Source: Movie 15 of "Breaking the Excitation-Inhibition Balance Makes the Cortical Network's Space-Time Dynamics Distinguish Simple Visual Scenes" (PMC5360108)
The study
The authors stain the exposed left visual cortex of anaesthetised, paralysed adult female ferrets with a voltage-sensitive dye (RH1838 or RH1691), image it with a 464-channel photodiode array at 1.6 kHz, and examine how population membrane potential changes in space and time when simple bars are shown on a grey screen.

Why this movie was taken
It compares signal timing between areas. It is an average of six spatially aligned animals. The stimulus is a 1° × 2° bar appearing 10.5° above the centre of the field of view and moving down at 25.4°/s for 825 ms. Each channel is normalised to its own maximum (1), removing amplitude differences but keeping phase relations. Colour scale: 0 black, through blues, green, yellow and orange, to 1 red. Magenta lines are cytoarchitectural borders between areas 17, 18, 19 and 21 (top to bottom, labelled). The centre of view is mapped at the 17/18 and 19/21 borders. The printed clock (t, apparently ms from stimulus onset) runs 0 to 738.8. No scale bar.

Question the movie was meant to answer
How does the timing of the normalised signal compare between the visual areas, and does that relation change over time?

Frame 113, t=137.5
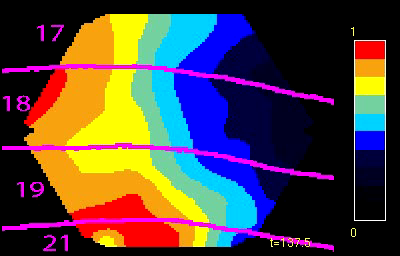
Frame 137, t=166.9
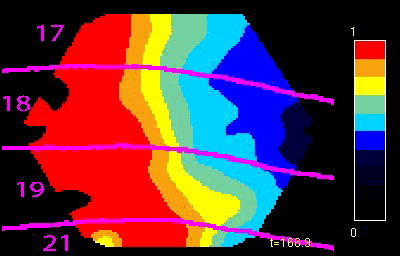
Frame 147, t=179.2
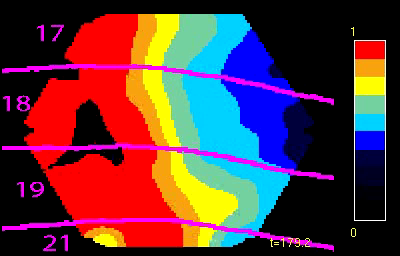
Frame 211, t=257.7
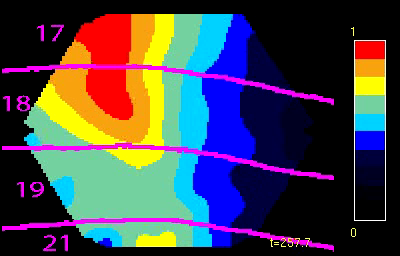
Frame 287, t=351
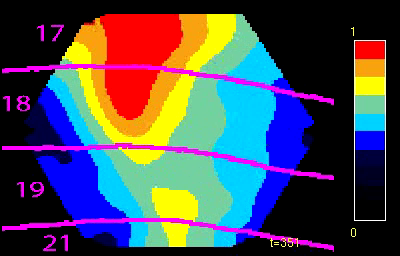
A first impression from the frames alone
Area order reverses between the two responses, and each response mostly keeps its own order in rise and fall. Seen: after bar onset 21 and 19 reach each fraction of their maxima before 18 and 17 (frames 69-121) and also decay first (frames 173-259). In the motion response 17 turns up first (about 305-310 ms, frames 249-276), 19/21 reaches 0.9 later (about 417-430 ms), and at the end 17 falls first while 19/21 holds on (frames 551-603). The relation therefore looks like a change of regime rather than a fixed conduction delay. Inference: a suddenly appearing bar may give 19/21 a steep, transient response with early recurrent or feedback influence, while the moving bar is carried by feedforward drive from 17/18, with larger receptive fields prolonging 19/21. Exceptions: lateral 17 outlasts 18 at about 500-590 ms, and 19 dips briefly near 528 ms. Phase lead in normalised signals does not show which area is driven first.

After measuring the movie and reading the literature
Visual areas swap timing order, mostly through map geometry
When a bar pops up and then glides through a ferret's view, higher visual areas seem to respond before the primary areas at first and after them later, but most of this swap seems to come from comparing spots that see different parts of the scene and from signal scaling, plus a somewhat briefer first response in the higher areas.

Two limits first. The central test, lags in each animal for both responses at matched sites, cannot be run: Movie 15 is one average of six animals. And nothing here tests mechanism.

Does the order of areas flip between the bar's appearance and its motion? Read straight across a column, the rise order does. At x=150 the 19/21 border reaches half of its first rise at 83 ms and 17/18 at 135 ms; in the motion response it is 326 ms for 17/18 and 380 ms for 19/21, and 17/18 leads in 5 of 5 columns tested. The first response also fades sooner in 19/21. But the rule that each response keeps its order while falling fails in 5 of 6 columns: 19/21 falls first there too (569 vs 582 ms at x=150), and only the right edge shows the reverse. Movie 6, with the same stimulus, disagrees and has 17/18 falling first at x=170-230.

Most of the flip has a plain cause. The scene is spread over more cortex in 17/18, so equal columns see different places. If so, the same-column order should depend on where the bar starts, and it does. At x=150-170, 19/21 leads by 27-30 ms (Movie 6) and 17-28 ms (Movie 7) for peripheral starts; for centre starts 17/18 leads by 24-32 ms in Movie 5 and 19/21 by 15 and 2 ms in Movie 4. At each area's strongest site, 17/18 starts first in 4 of 4 movies, and the paper's population value is 8.35 ms, 17/18 first. Against this, whole-area onset in Movie 7 is 19/21 first by 3 ms, and a 12 ms 19/21 lead remains at start sites in Movie 15. Scaling adds to the effect: the movie starts well above zero, and unequally between areas.

One element survives: 19/21 starts later yet ends its first excitation and turns to inhibition sooner in 4 of 4 movies, by 3-22 ms for inhibition, with an earlier peak in 3 of 4. The authors call that switch almost simultaneous and found no significant lag, so this is modest.

The paper already reports the early lead at 60-116 ms, but says differences vanish from 160 ms onward; its own movie shows otherwise. The nearest other paper gives centre-site onsets of 147 and probably 98 ms, matching the early lead, but a peak order opposite to Movie 15's.

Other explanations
(a) True regime switch: onset shaped by early recurrent/feedback input, motion by feedforward drive. For: the lag is not constant, and the group describes 19/21-to-17/18 back-propagation. Against: 17/18 starts first at strongest sites in 4 of 4 movies, and first excitation is 17/18-first by 8.35 +/- 5.74 ms in the paper (n=30); second rise and fall orders do not match in Movie 15. No causal test (cooling, silencing) exists here. Probability 0.12.

(b) Pure normalisation/display artefact. For: unequal t=0 levels, different normalising events. Against: the same-column lead is also in unnormalised derivative Movies 6 and 7. Probability 0.05.

(c) One fixed conduction delay. Against: brevity of 19/21, and a Movie 15 lag shrinking from 54 to 12 ms. Probability below 0.03.

(d) Averaging of misaligned animals. Cannot be excluded; event times vary by up to 70 ms between animals.

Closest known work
Nearest: PMC3691547 (Harvey & Roland 2013, opened in parts): same group, areas and single-bar control; the source's animals also took part in that study, so it is not independent. Table 1, bar down, centre site: onset/peak 147/483 ms (17/18, n=14) versus 98/431 ms in a second block also headed '17/18' that is probably 19/21 (inference). Same: earlier onset at the 19/21 centre. Differs: its peak is also earlier there (431 +/- 48 vs 483 +/- 16), which goes against the later 19/21 motion peak in Movie 15.
PMC5360108 (source, opened): early 19/21 lead, 17/18-first NEX, and off-array start sites.
PMC7574738 (passages): feedback anatomy to area 18, no timing.
PMC2441438 (not opened). Seven searches; Harvey et al. 2009 was not found or read.
Left as new: the 17/18-first second rise with shrinking lag in the average, and 19/21 starting later but ending sooner in 4 single-animal movies.

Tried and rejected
Absolute thresholds alone were supplemented by baseline-corrected half-rise because t=0 levels differ. The max-fall map is banded and not used; early max-derivative values of 32 ms there are quantisation artefacts. A check counted static edge pixels and had a wrong clock; superseded by a check. A check crashed. A check printout was truncated before Movie 4; a check covers it and adds Movie 5. An earlier idea that 17/18 always starts first by whole area is rejected: Movie 7 is 70 vs 73 ms the other way. Per-animal lags in the average cannot be computed from the files. The 645-690 ms re-rise in 19/21 was not pursued.

